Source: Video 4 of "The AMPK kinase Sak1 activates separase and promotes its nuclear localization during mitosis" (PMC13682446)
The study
The authors work with Saccharomyces cerevisiae and ask whether the kinase Sak1 affects separase (Esp1), the protease that cleaves cohesin. SAK1-E50K is a point mutant isolated in a suppressor screen of a separase mutant.

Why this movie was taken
To compare separase in living wild-type and SAK1-E50K cells, mixed in one concanavalin-coated chamber. Both strains carry Esp1-EGFP (green, separase). Only the wild type also carries Htb2-mCherry (red, histone, marks nuclei), so cells with a red nucleus are wild type and cells without red are SAK1-E50K. Three panels show the same field: EGFP, mCherry, merge. Airyscan2 imaging; printed clock 0 to 1 h 30 min over 31 frames (about 3 min per frame, although the caption says 2 min). Scale bar 10 µm. Synchronization is unsure: the caption says metaphase arrest and release by Cdc20 depletion and re-addition, but the main text cites this video for cells released from G1 arrest with α-factor.

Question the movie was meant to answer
Where is the separase signal in the cell over time, and does this differ between the two strains?

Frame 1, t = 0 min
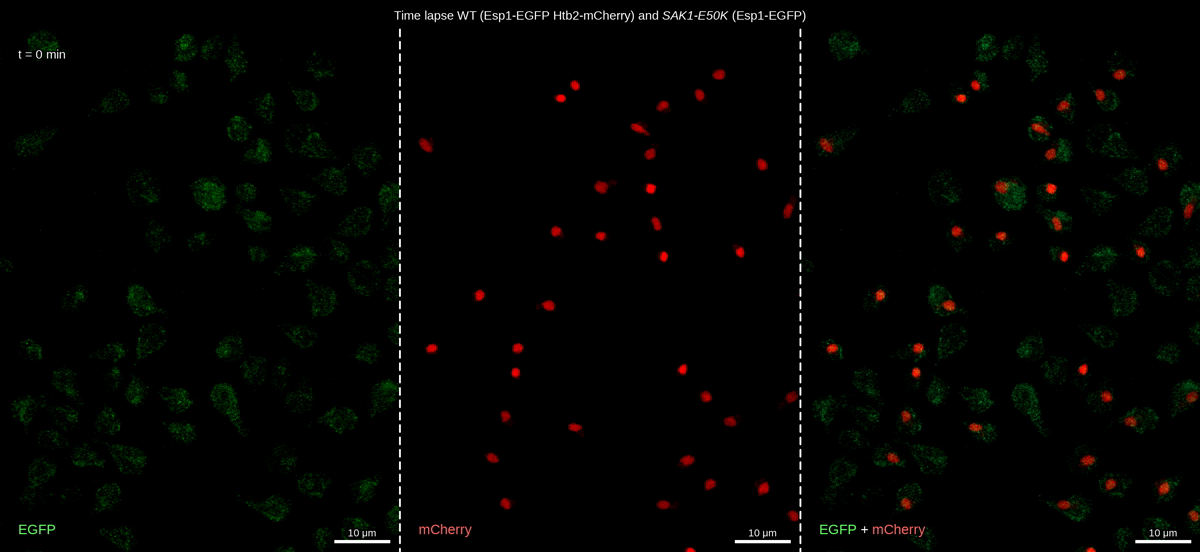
Separase (Esp1) is the protease that ends sister-chromatid cohesion by cutting the cohesin subunit Scc1. In budding yeast, securin (Pds1) holds it inactive and helps bring it into the nucleus. Before anaphase, separase builds up in the nucleus, at the spindle poles and on the spindle, and APC/C-Cdc20 then destroys securin and frees it. Mixing wild-type and SAK1-E50K cells in one chamber tests whether the altered kinase changes where or when separase gathers, under identical conditions.

Both strains now hold separase at a low level, spread in fine grains through the cytoplasm, with no clear nuclear focus, pole dots or spindle line. In wild-type cells, the histone-marked nucleus is a single compact body, often off-centre, and separase is at most slightly higher over it in some cells. Mutant cells lack this marker, so the darker round areas in some of them could be nucleus or vacuole.

Many cells taper to a point, like mating projections, and few show a clear large bud. This fits α-factor arrest in G1 better than metaphase arrest, where large-budded cells with nuclear separase would be expected. In G1, APC/C-Cdh1 keeps securin low, which probably explains the weak, cytoplasmic separase. The strains show no obvious difference yet.

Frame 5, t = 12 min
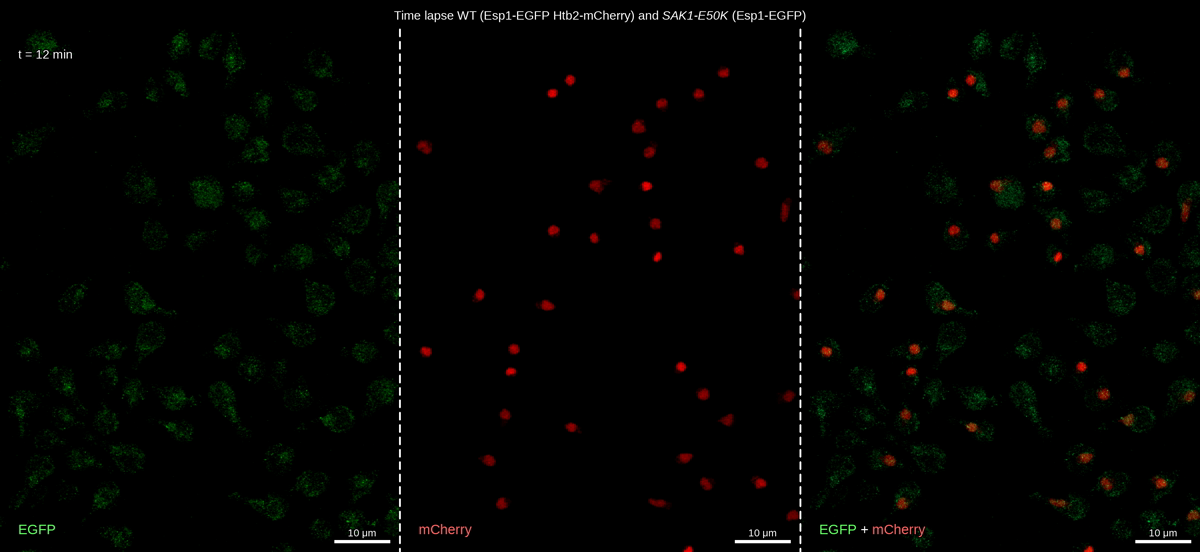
Separase is still mostly cytoplasmic in both strains, but a few cells show the first signs of gathering it in the nucleus by 12 min. In these wild-type cells separase thickens over the histone, and in a few SAK1-E50K cells one part of the cell is denser. The histone signal dims over the same minutes, probably from bleaching, while separase over it rises slightly, so the mixing seen in the merge is not only lost Htb2. No cell shows pole dots or a spindle line, and no wild-type nucleus divides.

Cells released from metaphase by restoring Cdc20 would usually begin anaphase within about this time, so the intact nuclei strengthen the case for release from G1. After α-factor is removed, cells must first pass Start, bud and replicate DNA. Securin probably begins to accumulate only in that window, and separase would follow as its carrier appears.

A few wild-type nuclei that were drawn out or pointed become rounder, as if the pull toward the mating projection relaxes, although a rotating nucleus would look similar. One does the opposite: by 12 min it tapers toward the narrow end of its cell, with separase gathering around that tip. No strain difference is visible yet.

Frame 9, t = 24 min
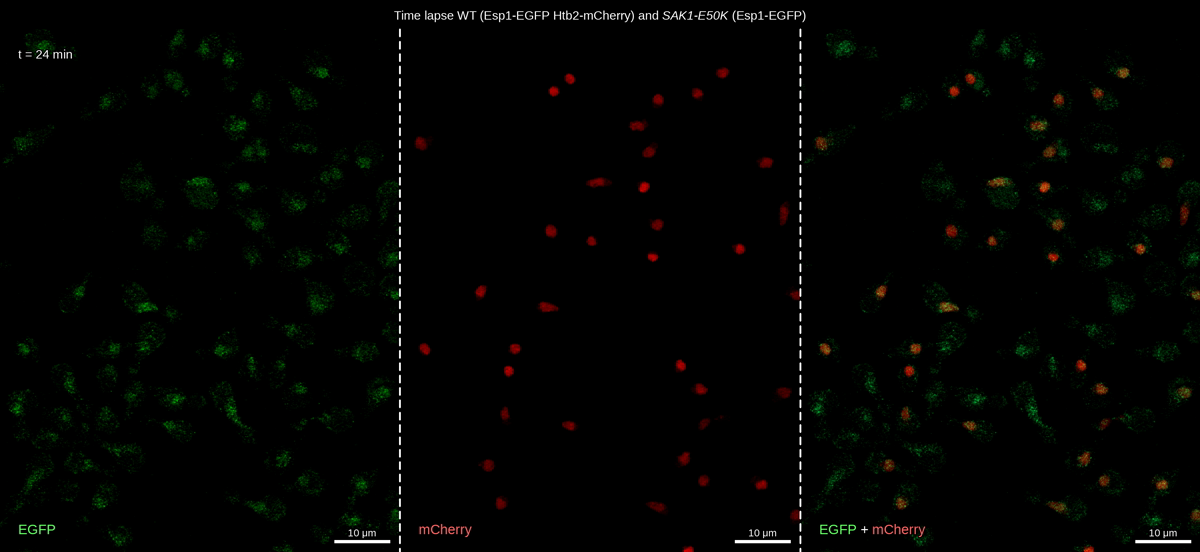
Separase is now moving from the cytoplasm into the nucleus in both strains, as expected when cells leave G1 and prepare for mitosis. The gathering becomes obvious at 15 to 18 min, and by 24 min the wild-type nucleus-to-cytoplasm ratio is about twice its value at 12 min. The patches coincide with Htb2 and are visible in the Esp1-EGFP signal itself, so Htb2 bleaching cannot explain the overlap. Most SAK1-E50K cells form similar single patches, presumably nuclei, over the same minutes, so import begins together in the two strains. Rising securin probably drives it, because APC/C-Cdh1 switches off after Start and securin promotes separase nuclear localization and spindle loading (PMC5880407). Securin is not labelled here, however, and the frames do not show whether separase is active. Small buds also swell at the ends of some projections.

Several wild-type nuclei elongate. The one that was tapering at 12 min stretches into a narrow extension, and by 24 min most of its histone lies beyond the neck, with a faint remnant behind. This could be nuclear migration through a bud neck or the start of anaphase. In one SAK1-E50K cell the patch has become a short line with a bright end by 24 min, a possible early spindle. Paired daughter nuclei are not yet clear anywhere.

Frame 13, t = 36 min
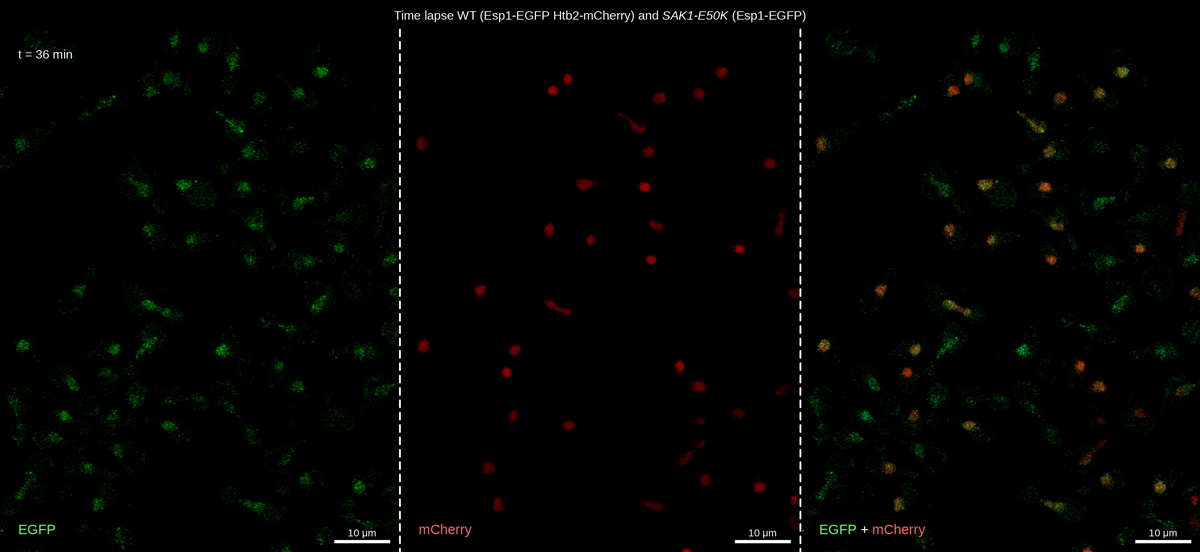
The first cells of both strains are now in anaphase, while most still hold a compact nuclear pool of separase. In one SAK1-E50K cell, separase narrows into a line through the bud neck with dots along it by 30 to 33 min, then fades to faint signal in mother and bud by 36 min. This is the pattern expected of separase on an elongating spindle and its poles, then leaving as the spindle disassembles, though tubulin is unlabelled. At least two other mutants pass from a bar or line to diffuse signal in the same minutes.

The wild-type nucleus that had slid beyond the neck at 24 min draws a bar of histone and separase back across the mother at 27 min and forms two bodies by 30 min, so its anaphase followed a migration into the bud. Its mother half keeps some separase until 33 min and loses it by 36 min, probably because securin has been destroyed and nuclear retention lost. Another wild-type nucleus stretches by 30 min and is drawn into two linked lobes by 36 min with thinning separase. Two more stretch from about 33 to 36 min with separase along them.

Anaphase this soon is early for cells just leaving α-factor, so the clock probably starts well after release. Slightly more mutants than wild-type cells have already lost their separase, but cells are poorly synchronized and the numbers are small.

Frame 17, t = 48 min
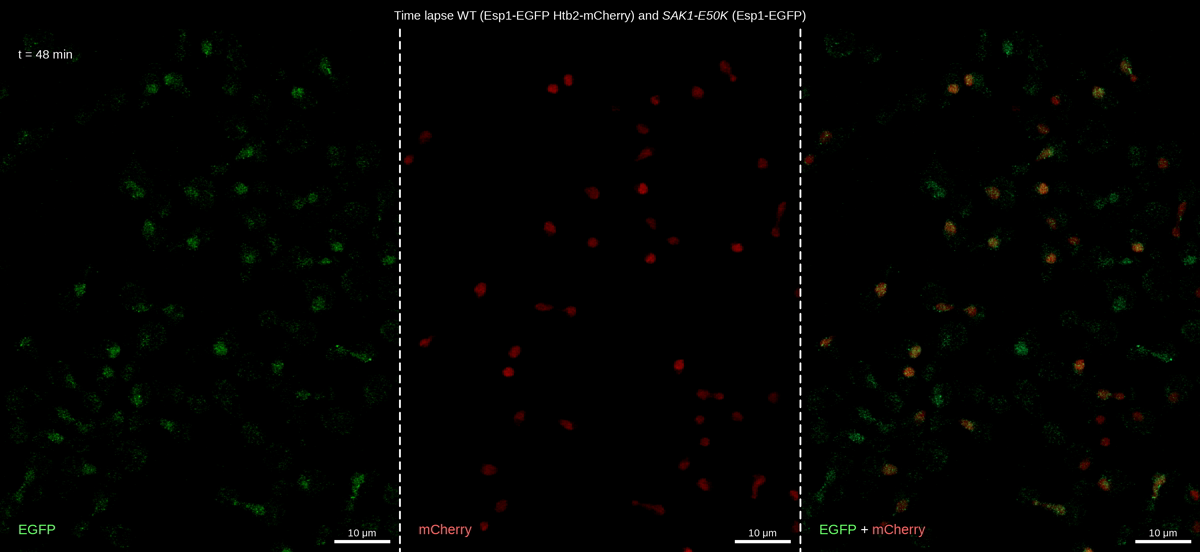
Anaphase is spreading through both strains, and separase leaves the nucleus as each division finishes. One wild-type nucleus already stretched at 36 min narrows to a histone bridge by 42 min and forms two bodies by 48 min. A neighbour extends at about 39 min and has nearly separated by 45 min. Both carry separase while stretching, including along the link between the lobes, and lose much of it afterward. Nearby undivided nuclei keep theirs, so bleaching alone cannot explain the loss. Separase over the whole field also drops by about a quarter in these 12 minutes, so it is not simply spilling back into the cytoplasm at full strength. Some is probably degraded once securin is gone, although thinly spread protein is harder to detect.

In one SAK1-E50K cell, a broad separase pool becomes a line with a dot at each end by 48 min, as expected for an elongating spindle and its poles. Another passes through a dotted line at 42 min and is diffuse by 48 min. A third keeps two linked separase lobes throughout, as if its nucleus straddles the bud neck without finishing.

One wild-type nucleus stays stretched throughout with little separase, so division pace varies within a strain. By 48 min roughly half of the mutants have lost their concentrated separase, against about a third of wild-type cells. SAK1-E50K cells therefore seem slightly ahead in loss, though not in arrival, but asynchrony could still produce this.

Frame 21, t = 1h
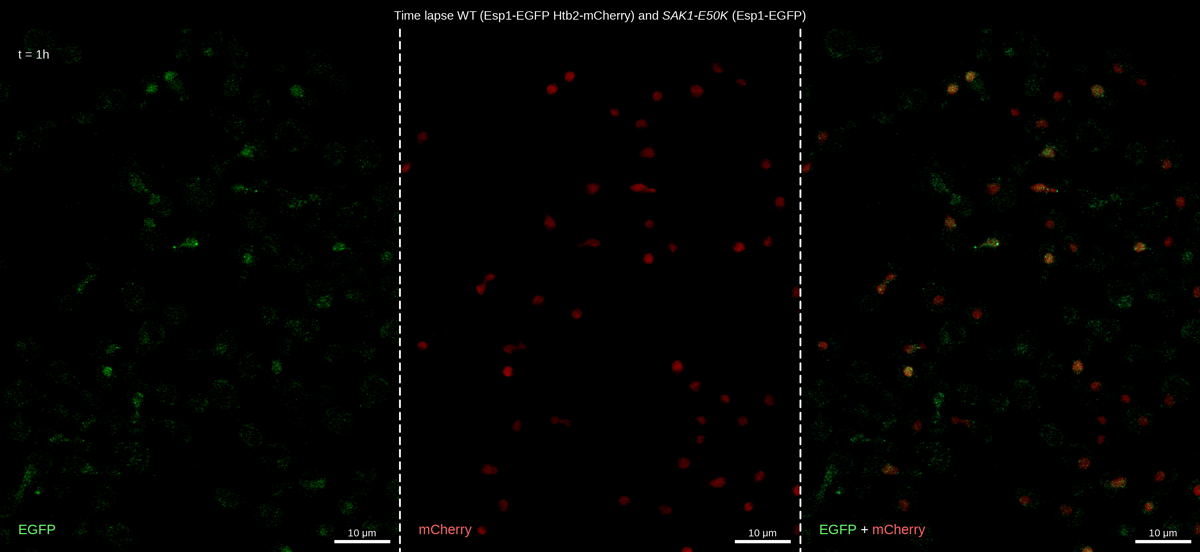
Anaphase continues in both strains, and separase appears on the probable spindle just before it leaves the dividing nuclei. One wild-type nucleus holds a compact separase pool through 54 min, then stretches by 57 min; by 1 h it has a separase dot at each end, as expected for spindle poles. A second wild-type nucleus extends at 1 h with separase dotted along it. In one SAK1-E50K cell, a separase pool that has long been elongated inside the mother finally reaches through the neck into the bud by 1 h, as two linked lobes. Another mutant draws its compact pool into a line from 57 min. The pattern is thus shared by both strains.

The loss can be fast: the mutant line with end dots at 48 min is only two faint patches by 51 min, probably as securin destruction and spindle disassembly remove its anchors. The wild-type nucleus that had stayed stretched with little separase resolves into two bodies by about 54 min, so it was slow rather than blocked.

Most compact, separase-rich nuclei remaining at 1 h are wild type. Nuclear import began together in the two strains, so this strengthens the hint that mutants finish somewhat earlier, though asynchrony and unequal cell numbers could also contribute.

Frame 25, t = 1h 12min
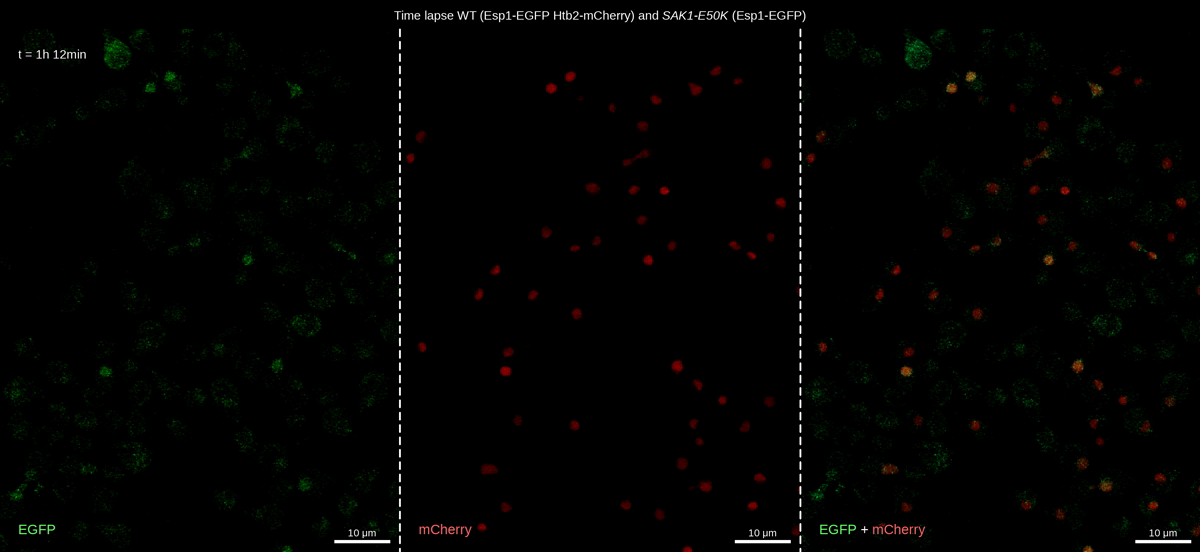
More cells finish anaphase here, and separase returns to a weak, scattered pattern that is fainter than at the start. Over the field it is now about half its level at 30 min. The field had stayed nearly level for that first half hour, so bleaching alone is an unlikely cause. Securin stabilizes separase as well as guiding it (PMC5880407), so separase may be degraded after securin goes, though this movie cannot show that.

The two wild-type nuclei stretching at 1 h each become two bodies by about 1 h 09 min, and separase on their probable spindles fades over the same few minutes. A third wild-type nucleus elongates from 1 h 03 min and has separated by 1 h 12 min with a dotted separase line still between its halves. A fourth stays short until 1 h 06 min, then doubles in length to about 6 µm and loses about half of its separase by 1 h 12 min, with its lobes still joined by histone. Separase therefore persists briefly on the link in some divisions. The linked SAK1-E50K lobes fade by about 1 h 09 min.

Nearly all remaining compact, separase-rich nuclei are wild type: about eight of some 30 wild-type cells against one of about 20 mutants. This strengthens the hint that mutants finish earlier, though asynchrony, or the Htb2 tag itself, could contribute. The bright, unmarked cell appearing at 1 h 06 min probably drifted in; its whole-cell signal may be autofluorescence.

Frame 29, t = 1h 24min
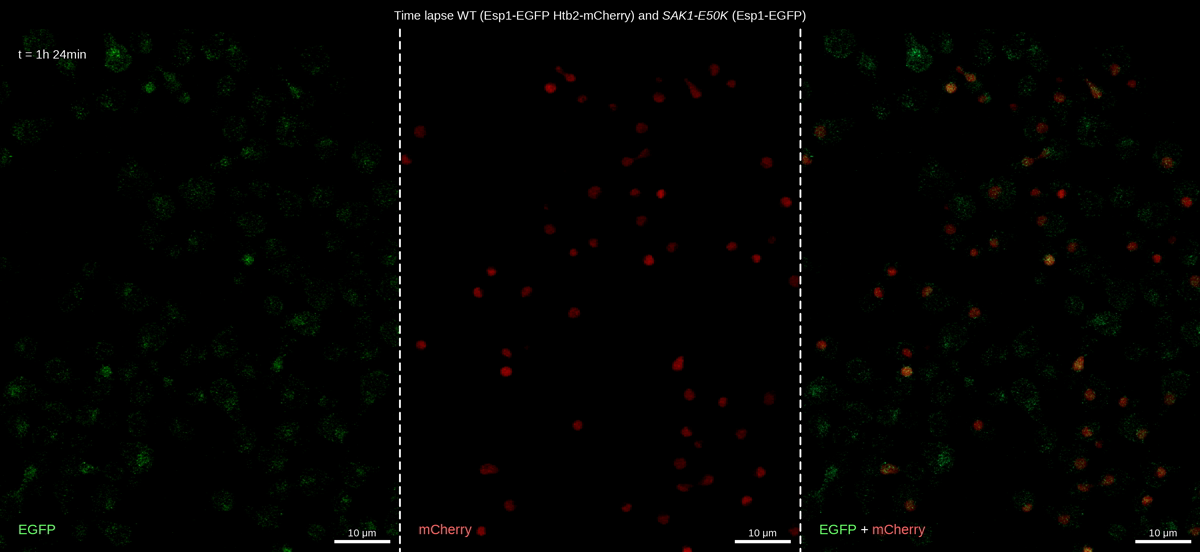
The remaining separase-rich nuclei are entering anaphase one by one, and separase again leaves as each divides. One wild-type nucleus keeps its main mass compact, with a small lobe poking toward the bud neck, until about 1 h 18 min. It stretches into a bridge by 1 h 21 min and is two separate bodies with falling separase by 1 h 24 min. The dotted line between the halves seen at 1 h 12 min is faint at 1 h 15 min and gone by 1 h 18 min, as expected when a late-anaphase spindle disassembles. The bridged nucleus that had lost about half of its separase stays about 6 µm long with a thin histone bridge and keeps the rest, so it is slow to finish rather than simply emptied.

Three other wild-type nuclei are elongated or pointed at 1 h 24 min, still with some separase, while a few stay compact and rich in it.

Separase is also starting to rise again in nuclei that divided earlier. In wild-type nuclei that split before about 50 min it climbs above its low of about 1 h to 1 h 12 min, and Htb2 is no longer dimming, so the merge is not misleading here. One SAK1-E50K cell whose separase patch had faded by 42 min now holds a new, denser patch. The next round of import has probably begun, though most mutants remain diffuse.

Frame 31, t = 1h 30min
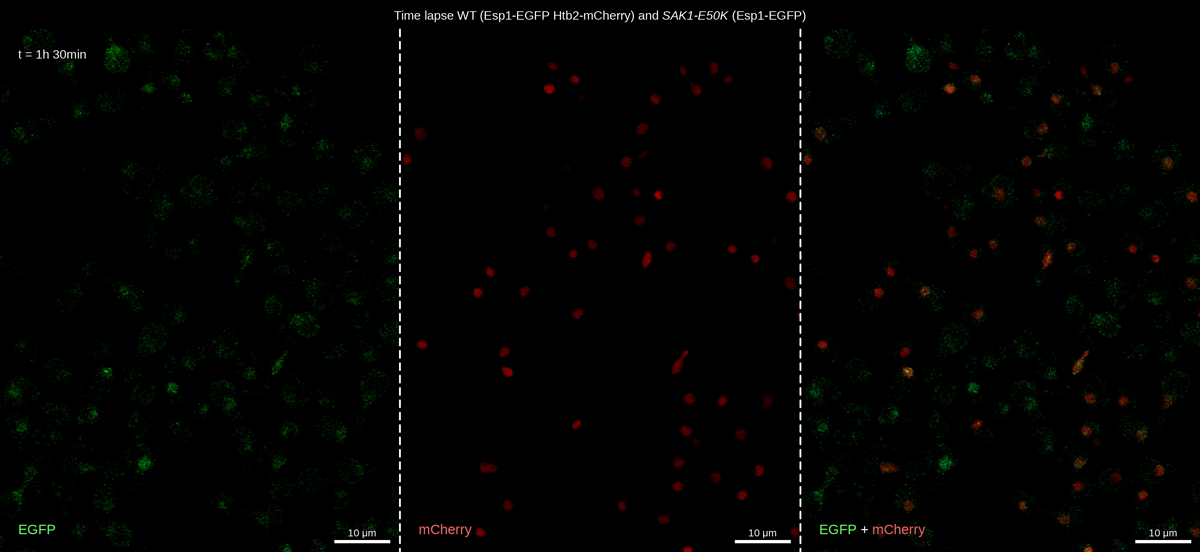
The last separase-rich wild-type nuclei are dividing while separase returns to nuclei that divided earlier. Of the three wild-type nuclei elongated or pointed at 1 h 24 min, two become separate bodies with reduced separase; one of them shows a separase dot on the link at 1 h 27 min. The third pushes a narrow extension out, probably through the bud neck, with separase still along it. The long-bridged wild-type nucleus is still joined at 1 h 27 min and appears separate only by 1 h 30 min. A compact neighbour begins stretching by 1 h 27 min as its separase pool dims. In another undivided nucleus, separase gathers into a short bright bar or spot, possibly a short spindle.

The denser SAK1-E50K cell from 1 h 24 min now holds a clear compact patch, and a second mutant patch forms by 1 h 30 min. The first cell had already gathered and lost separase once, so this is probably import for a second cycle. Wild-type nuclei that divided before about 50 min agree: separase over them has roughly doubled from its low at about 1 h to 1 h 12 min. Newly made securin is a likely carrier, but it is unlabelled.

Overall, both strains share the route from cytoplasm to nucleus and probable spindle, then loss after anaphase and a new rise. Import began together, while loss came somewhat earlier in the mutant; one asynchronous field cannot settle whether the mutation causes that.

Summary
Separase must reach the nucleus and spindle before anaphase, when securin destruction frees it to cut cohesin. At 0 min, both strains hold weak, mostly cytoplasmic separase, wild-type nuclei are undivided, and many cells taper like mating projections. This fits G1 release better than metaphase release. Separase begins to gather in a few nuclei by 12 min, obviously at 15 to 18 min and in most cells by 24 min, probably carried in by newly made securin. The first wild-type nucleus divides by 30 min, and anaphases are spread between about 30 min and the end. Separase then draws into lines with end dots, as expected on spindles and poles, while wild-type chromatin stretches alongside. Within minutes of division it fades to scattered signal. Over the field, separase stays level for 30 min and then falls by about half by 1 h 06 to 1 h 12 min, so it is probably partly degraded as well as dispersed. Some wild-type nuclei stay separase-rich and divide as late as 1 h 24 to 1 h 30 min. By then, separase is rising again in nuclei that divided earlier. Securin, tubulin and separase activity are not labelled.

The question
The movie answers where separase goes clearly, and the strain comparison partly. Separase is mostly cytoplasmic at 0 min, nuclear at 24 min, on probable spindles and poles at 48 min, and mostly dispersed by 1 h 12 min. Both strains follow this route, and nuclear gathering starts at the same time in both, so I see no difference in location or in import onset. Loss differs modestly: concentrated separase falls to half at a median of about 48 min in SAK1-E50K cells and 54 min in wild type (about 20 and 30 cells), and after 1 h 12 min nearly all separase-rich nuclei are wild type. Mutants therefore seem to pass anaphase somewhat earlier. This is one asynchronous field, the Htb2 tag is only in the wild type, and mutant nuclei are unmarked, so the cause is not settled.

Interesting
First, separase loss and chromatin separation are not tightly coupled. One wild-type nucleus lost about half its separase by 1 h 12 min, yet its chromatin stayed bridged until after 1 h 27 min; another kept a dotted separase line between separated halves. Early cleavage may suffice, with separase lingering on some spindles. I am moderately sure. Imaging a cohesin-cleavage sensor, tubulin and separase in z-stacks would test it.

Second, separase returns to nuclei soon after mitosis. Ten wild-type nuclei that divided early roughly double their separase between about 1 h 12 min and 1 h 30 min, while Htb2 stays steady, and one SAK1-E50K cell forms a second patch after losing its first. This probably marks the next cycle, and I am fairly confident. Lineage tracking with labelled securin would show whether securin carries it.

Third, late wild-type nuclei stay compact and separase-rich, then divide, whereas only about one mutant is as late. They may be delayed before anaphase or simply late to enter the cycle; several also gathered separase late, which favours late entry. Confidence is low; swapping the Htb2 tag and timing budding to anaphase would help.

